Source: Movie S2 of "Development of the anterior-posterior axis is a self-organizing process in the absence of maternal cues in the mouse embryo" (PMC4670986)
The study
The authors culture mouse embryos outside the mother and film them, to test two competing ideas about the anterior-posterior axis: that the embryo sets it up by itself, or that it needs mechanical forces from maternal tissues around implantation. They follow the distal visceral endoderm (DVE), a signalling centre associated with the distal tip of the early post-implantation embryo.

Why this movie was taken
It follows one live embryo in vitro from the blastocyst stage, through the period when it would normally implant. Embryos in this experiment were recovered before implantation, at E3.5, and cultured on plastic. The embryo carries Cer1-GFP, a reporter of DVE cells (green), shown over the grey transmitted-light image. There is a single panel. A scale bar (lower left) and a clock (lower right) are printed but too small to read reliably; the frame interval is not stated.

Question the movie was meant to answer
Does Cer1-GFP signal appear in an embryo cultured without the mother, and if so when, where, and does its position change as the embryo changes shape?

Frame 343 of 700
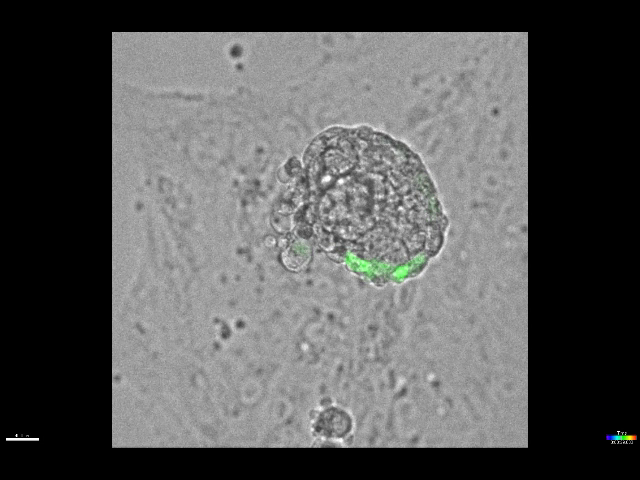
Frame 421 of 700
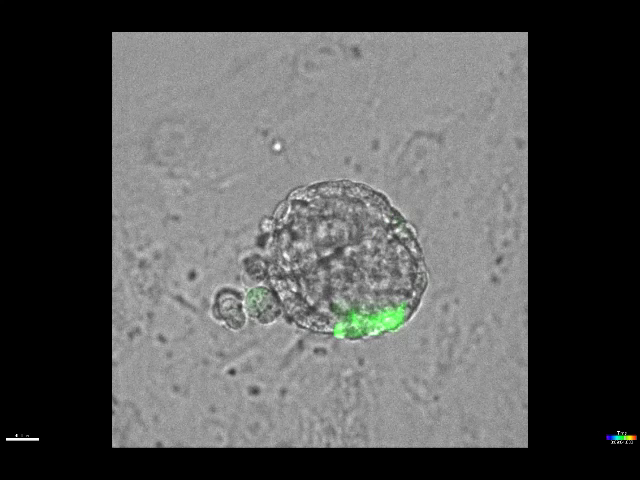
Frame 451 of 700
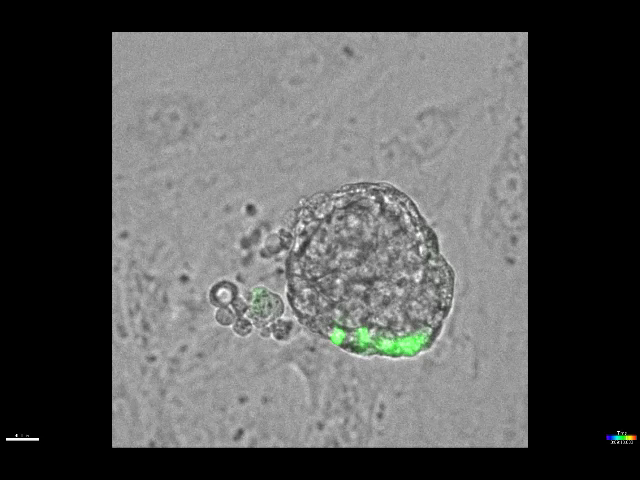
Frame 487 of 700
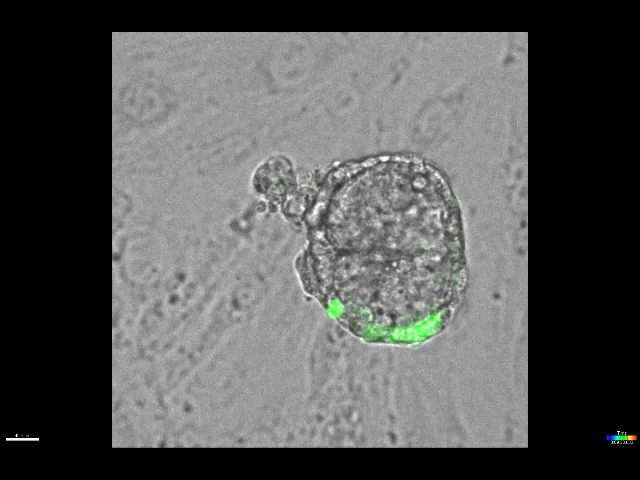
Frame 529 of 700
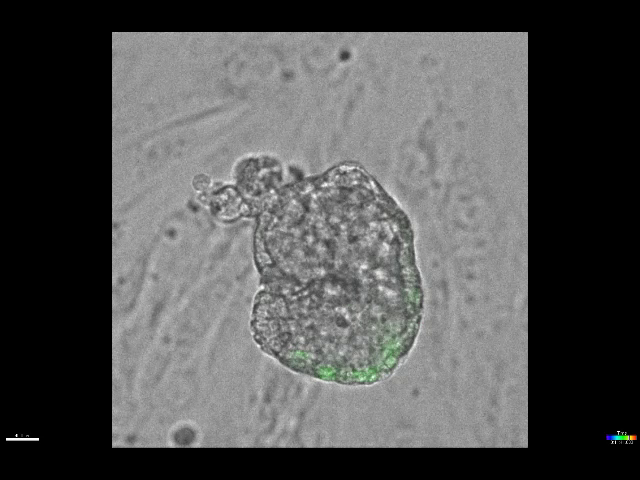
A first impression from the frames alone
A strong, thick, localised Cer1 domain forms before the embryo elongates. Seen: the reporter is already one bright, abruptly edged block while the body is nearly round (398-438). The transverse boundary becomes clear only around 478-487, and marked lengthening follows (518 onward). Known: the mechanical model holds that confinement by maternal tissue elongates the embryo and that this triggers DVE formation at the tip. Inference: in this embryo strong regional Cer1 expression comes before elongation and without confining walls, so elongation under squeezing cannot be its trigger here. Caveat: an end-on view could make an elongated body look round.

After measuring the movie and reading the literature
Axis-signalling cells light up before embryo lengthens
In one mouse embryo grown without its mother, the patch of cells that will help set the head-tail axis is already bright while the embryo looks round in a flat view, several hours before it visibly lengthens; the paper's own Figure 1A shows and arrows this sequence.

What could not be tested comes first. The claim needs a 3D shape measurement, and this is a single flat panel. It also needs more than one embryo: among embryos where both events can be ordered, two fit (this one, and S1E in stills) and one does not (Movie S3).

The early mouse embryo needs a small signalling patch, the distal visceral endoderm, to begin its head-tail axis. One proposal is that squeezing by the uterus lengthens the embryo and so switches on the patch. The reader noted a strong Cer1-GFP patch while the embryo still looks round.

In this one embryo the pixels agree. Each image is shown six times, and the printed times place one image about every half hour. At frames 343-397 (28.5-33 h) the aspect ratio is 1.17 and the body is no longer along the GFP axis than across it (0.98). GFP passes half of its later plateau near 30 h and about 90% by 35 h. The GFP axis lengthens from about 39-42 h, and clear elongation (1.46) comes at 45 h. The compartment boundary shows at about 38.5-39 h.

Several measurements limit this. GFP is present by frame 141, and at 20.5-25 h outlines including debris give aspect ratios up to 1.62, so roundness at first appearance is not established. A jump at 421 and a fall at 529, lasting to about 571, go with focus or position changes. Projected area rises over 421-451 and the axis turns near 463-475, so tilt may contribute. Against a fully end-on view, the patch sits at the rim, not mid-body.

No wall confines the embryo in the picture, which makes maternal squeezing an unlikely trigger here; that is inference. Cause is untested. Growth in size, attachment and tissue tension remain possible; a review cites a threshold of about 180 um that the round body may approach. In Movie S3 the spot appears on an already lengthened embryo, so no general order is claimed. Movie S1 ends before elongation.

The finding is not new. Figure 1A is stills of this movie, with arrows on the patch at 21:30 and 30:30 on the round body. S1E shows a second embryo, though its shape changes abruptly within 30 minutes, perhaps by rotation. The text already concludes that no external restriction is needed, and earlier work described Lefty1 and Cer1 before implantation. Only the measured lag is added, so I score it low.

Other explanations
1) Foreshortening (about 15% as full explanation, about 35% that it contributes): body already long but tilted. For: 2D view; axis reorients near 463-475 just when the boundary appears; position jump at 421 and area rise to 451. Against: an end-on distal cap should lie mid-body, yet the GFP centroid is at about 0.7-0.85 of the radius at the rim from 313 to 463. Deciding test, 3D stacks, not available. 2) Display/focus creates the brightness (about 10% for the 421 step, <5% for the domain): no background pixel passes the green threshold and the domain rises across 343-415, but the focus-linked steps are real. 3) Size, not shape (about 40%, compatible with the best explanation): a review cites AVE induction only after about 180 um egg-cylinder length, beyond ExE repression. The round body is about 175-180 by 150 px including margin; the scale label is unreadable and a rough conversion from Figure 1A gives about 160-190 um, so this cannot be decided. 4) Contact with plastic, outgrowth or attached debris gives a cue (about 15%): both are seen, no wall is seen; the paper's hanging drops argue against a substrate requirement.

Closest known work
Nearest, opened: PMC4670986, same embryo, same stills, same anti-confinement conclusion; what is left as new is only the measured lag in one embryo. PMC4216468 review (opened, passages): states the Hiramatsu 2013 proposal that confinement-driven elongation is needed for AVE induction, the 180 um figure, and pre-implantation Cer1/Lefty1; no comparable live sequence in passages read. Hiramatsu 2013 itself was not found in the search and not opened. PMC5686177 (opened, passages): Lefty1-positive DVE precursors in primitive endoderm E3.75-E4.5; other reporter. PMC1978209 (opened, passages): Cer1-GFP AVE is polyclonal; Cer1 expressed at E4.5; no shape time-lapse. PMC10476174 (opened, passages): engineered uterus, space and adhesion support egg cylinder growth; no Cer1 timing in passages read. PMC3353121 could not be opened.

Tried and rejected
First segmentation swallowed debris (AR up to 1.5 at frame 379, inside the window called round) and was replaced by one with a larger opening; the opening itself favours rounder outlines, though it still recovers AR 1.46-1.49 later. Two runs returned no output. Values before 313 not used as shape because outgrowth is included. Movie S3 whole-body AR (1.35 at 23, 1.39 at 24; 1.6 at 15-17 with a neighbour merged) not a true axis ratio because the proximal lobe is included; order there judged by eye. Clock and scale label of the main movie unreadable. The repeated frames are a regular 6-fold duplication, not splicing.

